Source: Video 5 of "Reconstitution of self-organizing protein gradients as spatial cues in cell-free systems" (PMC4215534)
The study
The authors put purified E. coli proteins into microfabricated, cell-shaped chambers of soft polymer (PDMS) lined with an E. coli lipid membrane, and test how Min proteins distribute and how chamber geometry affects this. MinD and MinE interact with each other and with the membrane, using ATP as energy source. There are no living cells.

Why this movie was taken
It belongs to a set in which chambers imitate different stages of bacterial septum closure by having a narrowing (neck) at mid-length. Two chambers are shown, one above the other, with long axes horizontal; the neck is narrower in the lower one. Both contain MinD and MinE (about 1 µM each). Only MinE is visible: 10% of it carries the dye ATTO655, shown in greyscale, so brighter means more labelled MinE. Chambers have a flat bottom and slightly tilted walls, and are about 10 to 12 µm wide away from the neck. Confocal time-lapse, 25 frames over 2 min in total (about 5 s per frame if evenly spaced); no clock is printed. Scale bar 10 µm.

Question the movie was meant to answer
How does the MinE signal distribute over time within each chamber, and does this depend on neck width?

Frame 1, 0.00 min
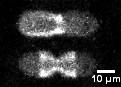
These chambers rebuild the E. coli Min oscillator from purified parts. From earlier work, MinD binds ATP, dimerizes and settles cooperatively on the membrane, then recruits MinE. MinE triggers ATP hydrolysis, so MinD detaches and must exchange its ADP for ATP in solution before rebinding, often elsewhere. In cells, this moves the division inhibitor MinC (absent here) from pole to pole, keeping FtsZ rings at mid-cell. The experiment asks whether narrowing the passage, as a closing septum would, lets the two halves oscillate separately.

The Min pattern is already organized, and differently in each chamber. In the wider-necked upper chamber, MinE occupies one half: it lines the left compartment's walls and peaks just at the neck, while the right half holds only weak signal. This fits a single MinD zone anchored at the left pole, with MinE concentrated at its edge like the E-ring of cells, though MinD is unseen. In the narrower-necked lower chamber, MinE is nearly mirror-symmetric, packed on the walls on both sides of the neck and partly through it, with both poles depleted. That suggests one MinD–MinE zone straddling the neck, or two meeting there. The dimmer interior is probably mostly dissolved MinE. One frame cannot show direction or oscillation.

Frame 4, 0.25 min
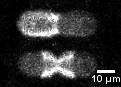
In both chambers the MinD–MinE zones are shrinking from their edges. In the wider-necked chamber, the MinE edge retreats about 2–3.5 µm toward the left pole in 15 s, to the middle of the neck, while MinE brightens along the left walls. MinE bridges the chamber at this edge most fully at about 0.17 min, probably on floor membrane, and the bridge is already weakening by 0.25 min. This resembles the E-ring of cells, where dense MinE strips MinD from the zone's rim and then rebinds to MinD further in.

In the narrower-necked chamber, both outer edges draw inward by roughly 1–1.5 µm, while MinE strengthens on the neck walls. Near-equal retreat from both sides favours one zone straddling the neck, or two coupled through it, being dismantled from both ends. The neck therefore has not isolated the halves into visibly independent patterns.

Released MinD is probably recharging with ATP and may be rebinding at the MinE-poor poles, but it is unlabelled and no new MinE zone has appeared there.

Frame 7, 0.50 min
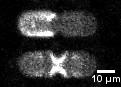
The zone at the narrow neck is now collapsing, and the collapse speeds up as it goes. Its length along the chamber falls from about 18 to 9 µm in 15 s, with little loss in the first 5 s and most in the last 10. Meanwhile MinE packs densely on the neck walls and fills the passage between them. MinE released at the rims probably rebinds to the remaining MinD, so the MinE:MinD ratio climbs and each rim is stripped faster. The two rims still retreat together, which supports a single or tightly coupled zone.

The two outer halves of this chamber have brightened slightly, with faint patches along their walls. This could be released MinE in solution or the first MinE recruited to new MinD zones; it is too weak to decide.

In the wider-necked chamber, the edge retreats only another 2 µm or so, leaving a dense MinE band on one side wall. The bridge across the chamber at this edge has faded, so it was transient. The right half shows no new zone.

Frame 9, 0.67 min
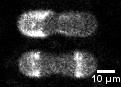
The narrow-necked chamber has completed a switch from centre to poles, the first direct sign of oscillation. MinE at the neck first shrinks to two wall patches and loses its bridge across the passage, then is gone within 10 s. While those patches persist, MinE gathers in each half about midway between neck and pole, with a dim gap between. The pattern therefore probably relocates through solution, with MinD recharging and rebinding, rather than sliding along the membrane. The faint patches noted at 0.50 min sit at these places, so they were probably early recruitment.

Each new MinE band now spans the chamber, with its sharper edge facing the neck and weaker MinE poleward. This fits E-ring-like rims on two polar MinD zones. Their near-simultaneous appearance suggests that the halves oscillate as coupled mirror images.

In the wider-necked chamber, the left zone's wall edges retreat another 4–5 µm in 10 s, clearly faster than before. A faint wall patch just right of the neck may be early MinE recruitment there, but needs confirmation.

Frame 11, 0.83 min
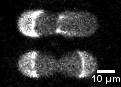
The wide-necked chamber is now starting its pole-to-pole switch. The wall patch just right of the neck is confirmed as early MinE recruitment: it brightens steadily, a partner appears on the opposite wall, and weaker MinE lines the walls poleward. MinD has therefore probably already rebound across the right half, with MinE collecting at the new zone's neck-facing rim. Meanwhile the old left zone retreats about 4 µm along both walls. MinE on the midline peaks at a fixed site about 9 µm from the left pole, where a weaker spot has stood since the start; the narrow-necked chamber's left band peaks at the same distance. Floor membrane is probably better in view there, so this bright bridge does not mark a slower rim. The new rim forms while the old zone persists, with a MinE-poor gap between, consistent with exchange through solution.

In the narrow-necked chamber, both polar zones are being dismantled from their neck-facing rims, with MinE rising behind them. The right rim moves about 2–3 µm and the left walls only 1–1.5 µm, so the halves remain in step but are not exact mirror images. No MinE zone has yet returned at the neck, where MinD may be rebinding unseen.

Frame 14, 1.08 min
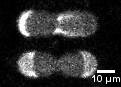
The wide-necked chamber is emptying its old zone into the left pole. The zone's wall edges retreat 5–6 µm at a fairly steady 1–2.5 µm per 5 s. MinE also fills the dimmer interior behind the rim, so rim and interior merge into one dense polar crescent about 4–5 µm thick. As in the narrow-neck collapse, released MinE is probably crowding onto ever less MinD. In the right half, MinE strengthens and lengthens along both walls, still densest at the neck. One patch extends slightly into the neck, but no bridge spans the chamber. The new zone is therefore maturing before the old one is gone.

In the narrow-necked chamber, both polar zones shrink only about 1–2 µm, while MinE becomes more even behind their rims. The right rim loses its sharp midline peak. The MinE held in each pole hardly changes, so this is probably a slow loading phase, in which MinE released at the rim rebinds further in. No MinE has gathered at the neck, so any MinD rebinding there remains unseen.

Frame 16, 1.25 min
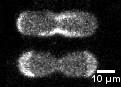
The wide-necked chamber has nearly finished its pole switch. Its left polar crescent thins from about 4–5 to 3 µm in the first 5 s, then fades to a dimmer line of about 2–3 µm and shortens along the walls. MinD there is probably almost exhausted, leaving MinE too few binding sites.

As the crescent fades, MinE spreads through the neck along one wall, reaching about 9–10 µm past the neck's middle, nearly all in the last 5 s. The opposite wall shows no comparable advance. Newly released MinD has probably rebound on this stretch of membrane and recruited MinE. The neck therefore does not confine the new zone to the right half.

In the narrow-necked chamber, both polar zones dim and their rims blur. On the left, the wall edges withdraw only 1–2 µm, and the midline dims most at its fixed bright site. Each pole now holds about a tenth less MinE, whereas it had held steady before, so release is probably starting to outpace rebinding as MinD runs low. MinE has still not clearly returned at the neck.

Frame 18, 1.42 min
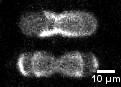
The narrow-necked chamber is switching back from poles to centre. MinE gathers across both halves 4–6 µm from the shrinking polar crescents, with MinE-poor gaps between, first faintly, then within 5 s as clear rims. They bound one zone about 27 µm long that straddles the neck and is dimmer inside it. This supports the suspected unseen MinD rebinding around the neck, with MinE collecting at the zone's two outer edges. Both polar crescents collapse together, though the right one is weaker and its facing rim sharper, so right may lead slightly. The narrow neck still leaves the halves coupled as near mirror images.

The wide-necked chamber has completed its pole switch: MinE is gone from the left pole within 5 s. The leading wall edge peaks about 11 µm past the neck's middle at 1.33 min and has already slipped back about 1 µm. The lagging wall now also carries MinE past the neck and is still creeping outward, to about 7 µm. The new zone has therefore about reached its full extent, with MinE loading at its rim, and the two walls are out of step. Weaker MinE lines the walls toward the right pole, roughly mirroring the starting pattern.

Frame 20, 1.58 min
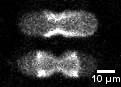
The narrow-necked chamber has completed its return from poles to centre, and the new zone is already being dismantled. MinE leaves the right pole within 5 s and the left pole in the next 5 s, so the right half does lead slightly. The outer rims of the central zone draw inward, by about 2 µm on the right and 1 µm on the left, while MinE packs into dense wall patches in both halves. The zone, about 23 µm long, is nearing its starting length of about 20 µm, implying a cycle slightly longer than 1.6 min, with the halves still coupled through the neck.

In the wide-necked chamber, the right-hand zone has turned from growth to retreat. Its denser wall edge withdraws steadily, about 2–3 µm toward the neck in 10 s; the opposite edge barely moves. MinE also strengthens along the denser wall toward the right pole, probably as MinE released at the rim rebinds to MinD further in. This chamber is only now approaching the mirror image of its start, so its full pole-to-pole cycle is clearly longer.

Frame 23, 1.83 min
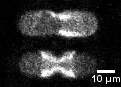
The wide-necked chamber's right-hand zone is retreating out of the left half, one wall after the other. MinE on the denser wall erodes by about 2 µm, then withdraws 4–5 µm in a single 5 s step. The opposite edge loads with MinE for 10 s, then its dense part jumps back about 7 µm, leaving a weaker trail left of the neck. Delayed MinE loading probably explains this lag. Both dense edges now sit level at about the neck's middle. That mirrors the pattern at 0.33–0.42 min rather than the very start, so half a cycle takes about 1.4–1.5 min and a full one would outlast this movie. The left half brightens only faintly, most on one wall about 10 µm from the neck, and shows no definite new zone.

In the narrow-necked chamber, the central zone shortens from about 23 to 19 µm, slowing toward the end, as MinE fills the walls through the neck. Its rims still retreat together. MinE released there is probably rebinding inward, as in the first cycle. The starting pattern recurs during this interval, giving a period near 1.7 min, clearly shorter than the wide-necked chamber's.

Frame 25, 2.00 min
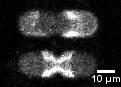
The wide-necked chamber is beginning its return switch: MinE is collecting in the left half while the right zone still holds dense MinE. First the faint patch on one left wall firms up. Within 5 s weak MinE crosses the half at the fixed bright site about 9 µm from the left pole, while MinE lines the opposite wall nearer the neck. MinD has probably rebound there, across a MinE-poor gap of about 8–15 µm. The old edges retreat only about 3 µm, and the trail left of the neck vanishes.

This recruitment starts about 1.2 min after the first switch's, earlier in the old zone's retreat and farther from the neck. Timed by its retreating edges, the half-cycle is nearer 1.4–1.5 min, so a full cycle is only roughly 2.3–3 min.

In the narrow-necked chamber, the central zone shortens by just 1–1.5 µm as MinE thickens on the neck walls, resembling the slow phase before the first collapse. The wider-necked chamber thus alternates pole to pole, whereas the narrower-necked one alternates between centre and both poles, its halves still coupled.

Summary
Purified MinD and MinE form a self-sustaining pattern using ATP. From other work, ATP-bound MinD settles on membrane and recruits MinE, which triggers hydrolysis. MinD then detaches, recharges in solution and rebinds elsewhere. Only MinE is visible, so the MinD steps are inferred. The chambers are alike (about 44 µm long) except for the neck, about 11 µm wide in one and 8 µm in the other.

In the wider-necked chamber, MinE lines the left half at 0.00 min, retreats into a polar crescent by 1.08 min and leaves that pole by about 1.33 min. MinE recruitment right of the neck starts at about 0.67 min. This zone reaches up to 11 µm past the neck, retreats from about 1.4 min, and MinE re-forms on the left from about 1.83–1.92 min. The movie ends short of a full pole-to-pole cycle, which would take roughly 2.3–3 min.

In the narrower-necked chamber, MinE straddles the neck, collapses onto it by about 0.6 min, appears in both outer halves by 0.67 min and rebuilds centrally by 1.42–1.58 min. Its cycle lasts roughly 1.7 min. New MinE rims form before old zones vanish, supporting exchange through solution.

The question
MinE oscillates in both chambers but in different modes. In the wider-necked chamber it alternates between left and right halves (0.00, 1.08, 1.58 and 2.00 min). In the narrower-necked one it alternates between the centre and both poles at once (0.00, 0.67, 1.08 and 1.58 min), each half a near mirror image of the other.

The movie answers the first part clearly. On neck width it answers only partly, with one chamber per width and about one cycle, but Video 1 of the same paper helps. There, all twelve straight chambers of 34–46 µm examined alternate pole to pole and all eight of 54–66 µm alternate between centre and both poles. The wider-necked chamber thus behaves as its length predicts, and the narrower-necked one like a longer chamber. Narrowing the neck probably favours the doubled mode, as model work with static constrictions also found (reviewed in PMC4446092). Video 1 uses another dye and other chambers, so it is not a matched control.

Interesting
1. The doubled mode needs no neck: long straight chambers in Video 1 show it too. Mirror symmetry here therefore does not show two separate oscillators; one chamber-wide pattern, with the right leading by about 5 s at 1.4–1.6 min, fits as well. In living cells, different Min patterns can persist in the same geometry (PMC4923923), so starting conditions might also have set the mode. The modes are clear, the cause less so. Test: many chambers per neck width at fixed length, including no neck and a closed neck.

2. The wider-necked chamber carries denser MinE on the same side wall in both halves (0.00, 1.58 min), where edges often move out of step. This could mean uneven membrane or wall tilt affecting binding; a tilted focal plane could mimic it. A fixed midline bright site about 9 µm from the left pole in both chambers suggests that floor visibility does vary. The asymmetry is clear, its cause uncertain. Test: add a membrane dye, take z-stacks and compare many chambers.

3. The second wide-neck switch recruits MinE earlier in the old zone's retreat and farther from the neck (0.67 versus 1.83–1.92 min). The oscillation may be unsettled or the poles unequal. Confidence is low with two events. Test: record many cycles.

